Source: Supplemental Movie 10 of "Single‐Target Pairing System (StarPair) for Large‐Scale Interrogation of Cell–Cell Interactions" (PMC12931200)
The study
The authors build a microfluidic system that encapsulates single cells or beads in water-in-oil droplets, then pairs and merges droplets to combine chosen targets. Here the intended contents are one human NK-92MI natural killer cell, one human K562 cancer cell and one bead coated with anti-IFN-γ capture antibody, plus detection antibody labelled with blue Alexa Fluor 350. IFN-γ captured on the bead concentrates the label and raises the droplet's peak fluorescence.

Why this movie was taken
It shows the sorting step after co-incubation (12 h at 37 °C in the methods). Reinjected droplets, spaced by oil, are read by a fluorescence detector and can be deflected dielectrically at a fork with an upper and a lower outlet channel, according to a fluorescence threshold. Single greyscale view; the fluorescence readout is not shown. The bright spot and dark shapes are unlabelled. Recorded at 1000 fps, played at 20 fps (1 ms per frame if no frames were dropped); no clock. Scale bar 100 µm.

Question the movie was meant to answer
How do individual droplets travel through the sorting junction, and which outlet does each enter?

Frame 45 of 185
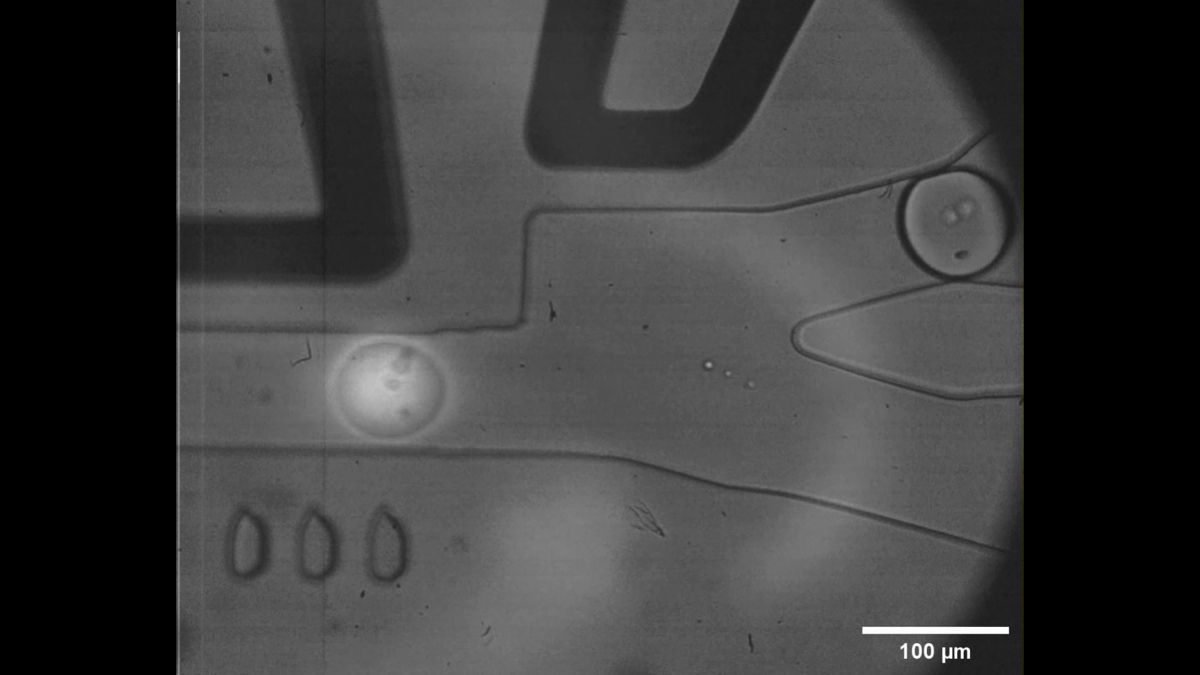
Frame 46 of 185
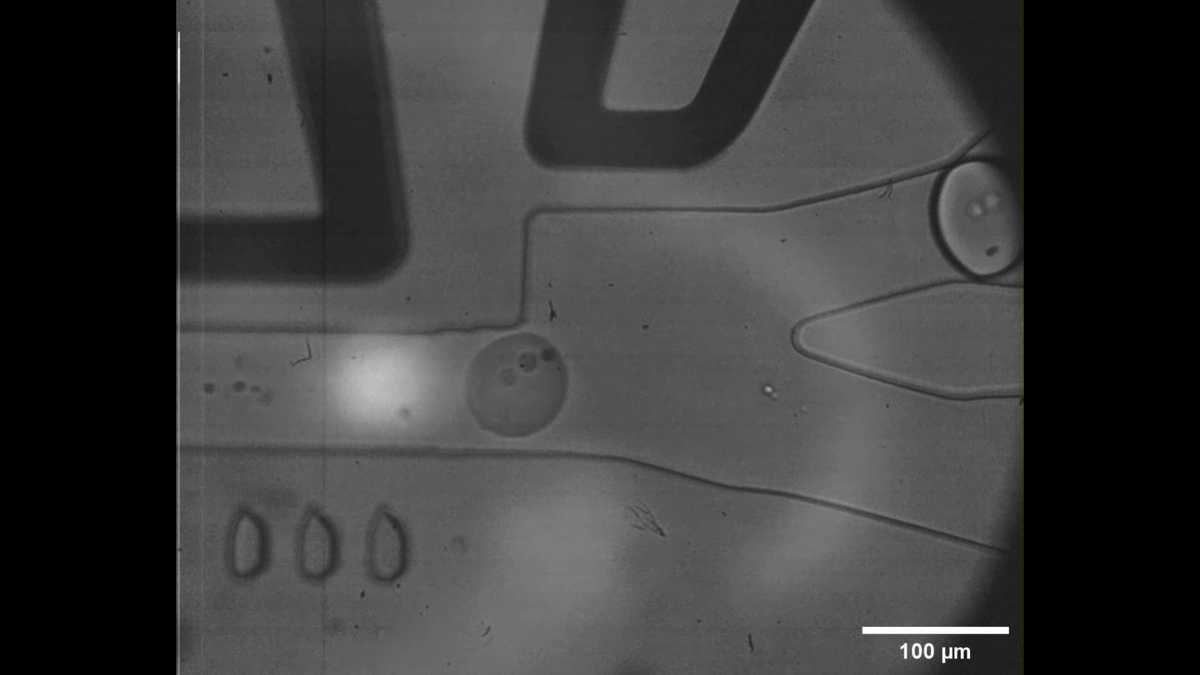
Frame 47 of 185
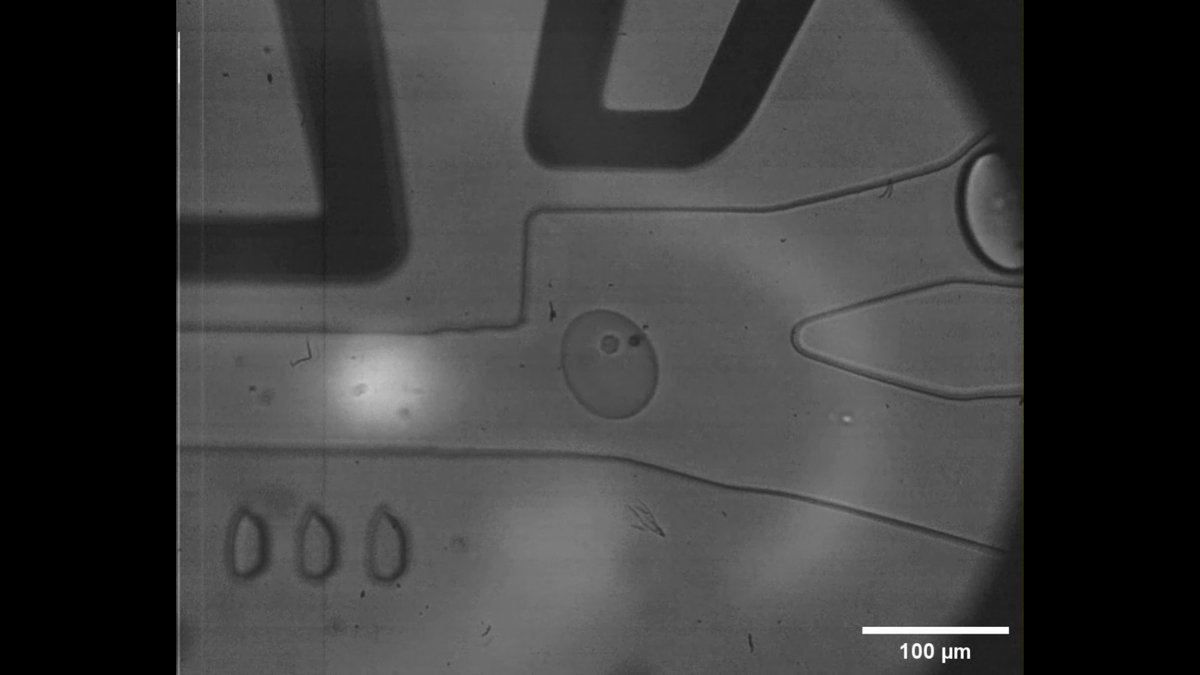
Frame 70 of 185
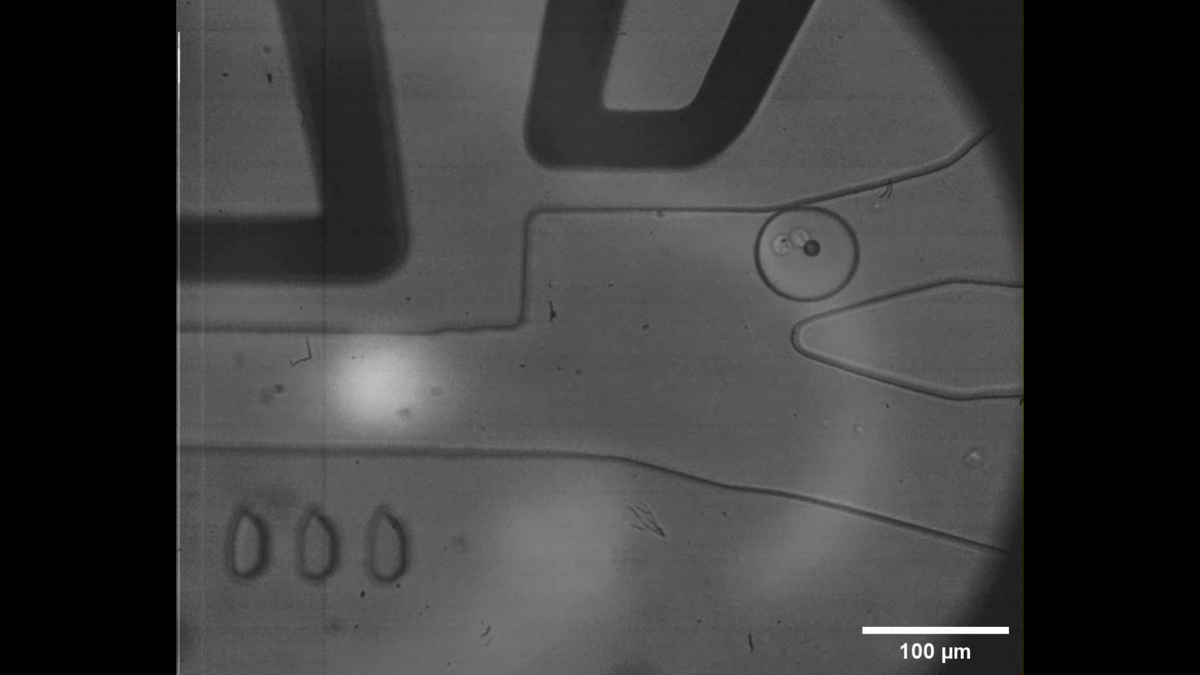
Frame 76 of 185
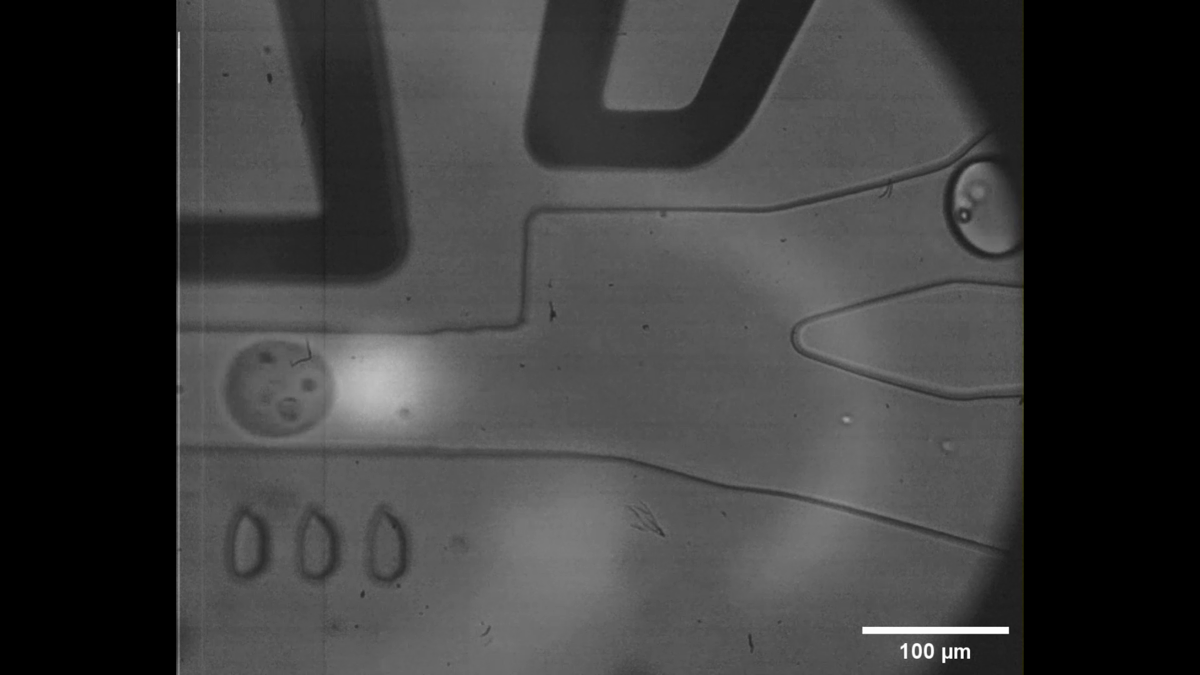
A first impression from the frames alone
Tiny bodies run ahead of every selected droplet, as if shed from its field-stretched tip. Seen: faint specks lie close to the upper wall ahead of all four selected droplets (frames 37, 69-70, 137, 179). I did not see matching specks ahead in the upper outlet in the sampled frames around most unselected droplets. The fifth droplet's speck moves about 27 µm between frames 69 and 70. Traced back at that speed, it reaches the droplet's pointed tip near the wall around frame 64. Similar back-tracing puts the other specks near the wall-contact zone at about the time of each pull. The third and fifth droplets have sharp points toward the electrode (frames 32, 64). Known: conducting water drops in oil under strong fields can form cones and eject fine daughter droplets. Inference: selection itself may shed tiny amounts of liquid. The volume lost would be negligible, but label, cytokine or nucleic acid could enter the collected oil. The notes mention one such speck, for the ninth droplet, and attribute it to slow oil flow.

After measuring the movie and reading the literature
Chosen droplets shed tiny bodies when pulled
In one movie, all four droplets pulled toward the collection channel were accompanied by tiny bodies appearing near their stretched tips within a few milliseconds, most likely droplets of their own liquid, while none of the seven full-size droplets followed through the junction without being pulled did this.

Two limits come first. Nothing here shows what the bodies are made of, and the effect does not repeat in the cell-free Movie 8: 0 of 2 complete selections, although the same detector recovered 40 of 40 specks pasted into that movie.

Within Movie 10 the observation is firm. New bodies appear near the upper wall in 4 of 4 selected droplets and, by the same script followed by track reading, in 0 of 7 full-size unselected ones. Two unselected events gave raw detections, which trace to a single older body left after the ninth droplet.

The third and fifth droplets are drawn into sharp cones at frames 32 and 63. One frame after the third droplet's cone, a round body 10-12 µm across lies beside the blunted tip, and finer specks run ahead at about 17 µm per frame. The fifth droplet's speck moves 26.5 µm between frames 69 and 70, as the reader estimated. The ninth droplet's tip region is empty at frame 130 and has bodies on both sides at 131. The twelfth sheds specks too. Neither of these two was caught with a sharp cone.

The reader's own refuting test was specks upstream before the pull. None was found near the tips in the preceding frames; oil specks travel mid-channel.

Tracking adds something the reader missed. After the fifth and ninth droplets a slow body remains at the wall, moving about 1 and 5 µm per frame. The fifth droplet's lasts over 100 frames and is the dark object ahead of the ninth and twelfth when their pulls begin. The third leaves none.

The best explanation, inferred, is field-driven emission from the droplet's pole, known for drops in strong fields. Movie 8's blunt tips and roughly slower rise fit a weaker effective pull, but its cleaner oil also leaves debris as a rival. I found no sorting amplitude in the text read. A 10 µm sphere is about 0.5 pL (arithmetic), well under 1% of the parent, so an effect on the paper's conclusions is unlikely.

The paper discusses breakup for merging, not sorting; Figures 1, 6 and S12 do not show it. The nearest paper opened reports whole droplets torn by a sorting pull. This is a new case of a known kind: four events in one movie, useful as a warning sign for sorter settings, with little biological weight.

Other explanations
1. Specks already in the oil, drawn up or swept along. For: specks are common here and absent from the cleaner Movie 8, which is also where shedding is absent, so this confound is real. Against: inlet specks run mid-channel; none was near the tip zone in f32, f63 or f130; the 10-12 µm D3 body has no precursor; D9's lie on both sides; 0 of 7 unselected droplets bring any there. Probability 0.07.
2. Material adhering to the droplet surface, or hidden by it, thrown off by the pull (debris, surfactant aggregates, stuck micro-droplets). For: D5's dark body; rounded tips in 2 of 4. Against: the round D3 body after a sharp cone. Probability 0.12 for most fast bodies; about even for D5's dark body.
3. Wetting residue left on the wall at detachment. May explain the slow bodies after D5 and D9; cannot place fast bodies ahead of the droplet. A complement.
4. Compression or splice artefact. Bodies move smoothly over about 6 frames, D5's over 100. Below 0.01.

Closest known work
Nearest: PMC11530522 (NOVAsort; opened by keyword). A side-pulling sorter tears 110 µm droplets at 1800 Vp-p, 100 Hz. Same: the selection pull breaks the droplet. Left as new: micrometre bodies shed while the parent is sorted apparently whole, and slow wall bodies after 2 of 4 selections.
PMC10018449 (opened by keyword): a higher sorting field may break droplets by surface instability; no satellites in passages read.
PMC6220162 (opened by keyword): warns of electrosplitting at high voltage; no satellites in passages read.
PMC7603096 (review; opened by keyword): drops in strong fields, including surfactant-laden aqueous ones, form cones and eject tiny daughters. Same mechanism proposed here; no satellites in a sorter in passages read.
PMC5007668 (abstract only): a conical cusp emits a tiny first drop.

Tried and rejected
Went against the reading: Movie 8, 0 of 2; no cone in D9 or D12; no deposit after D3; debris-rich oil in this movie; one isolated detection in Movie 8 at (707,246) f238, not followed as a track, against a quiet-frame rate of 0.07 per frame, treated as noise.
Technical: first Movie 8 strip missed the wall and was redone. Blob counts caught droplet edges and cells, so masks were added and tracks read individually. An area estimate for the D3 body merged with the parent's edge; line profiles used instead. Corrected from the first version: D9's deposit moves about 5, not 1, µm per frame. Movies 1 and 2 only by eye; one script failed on a missing file.

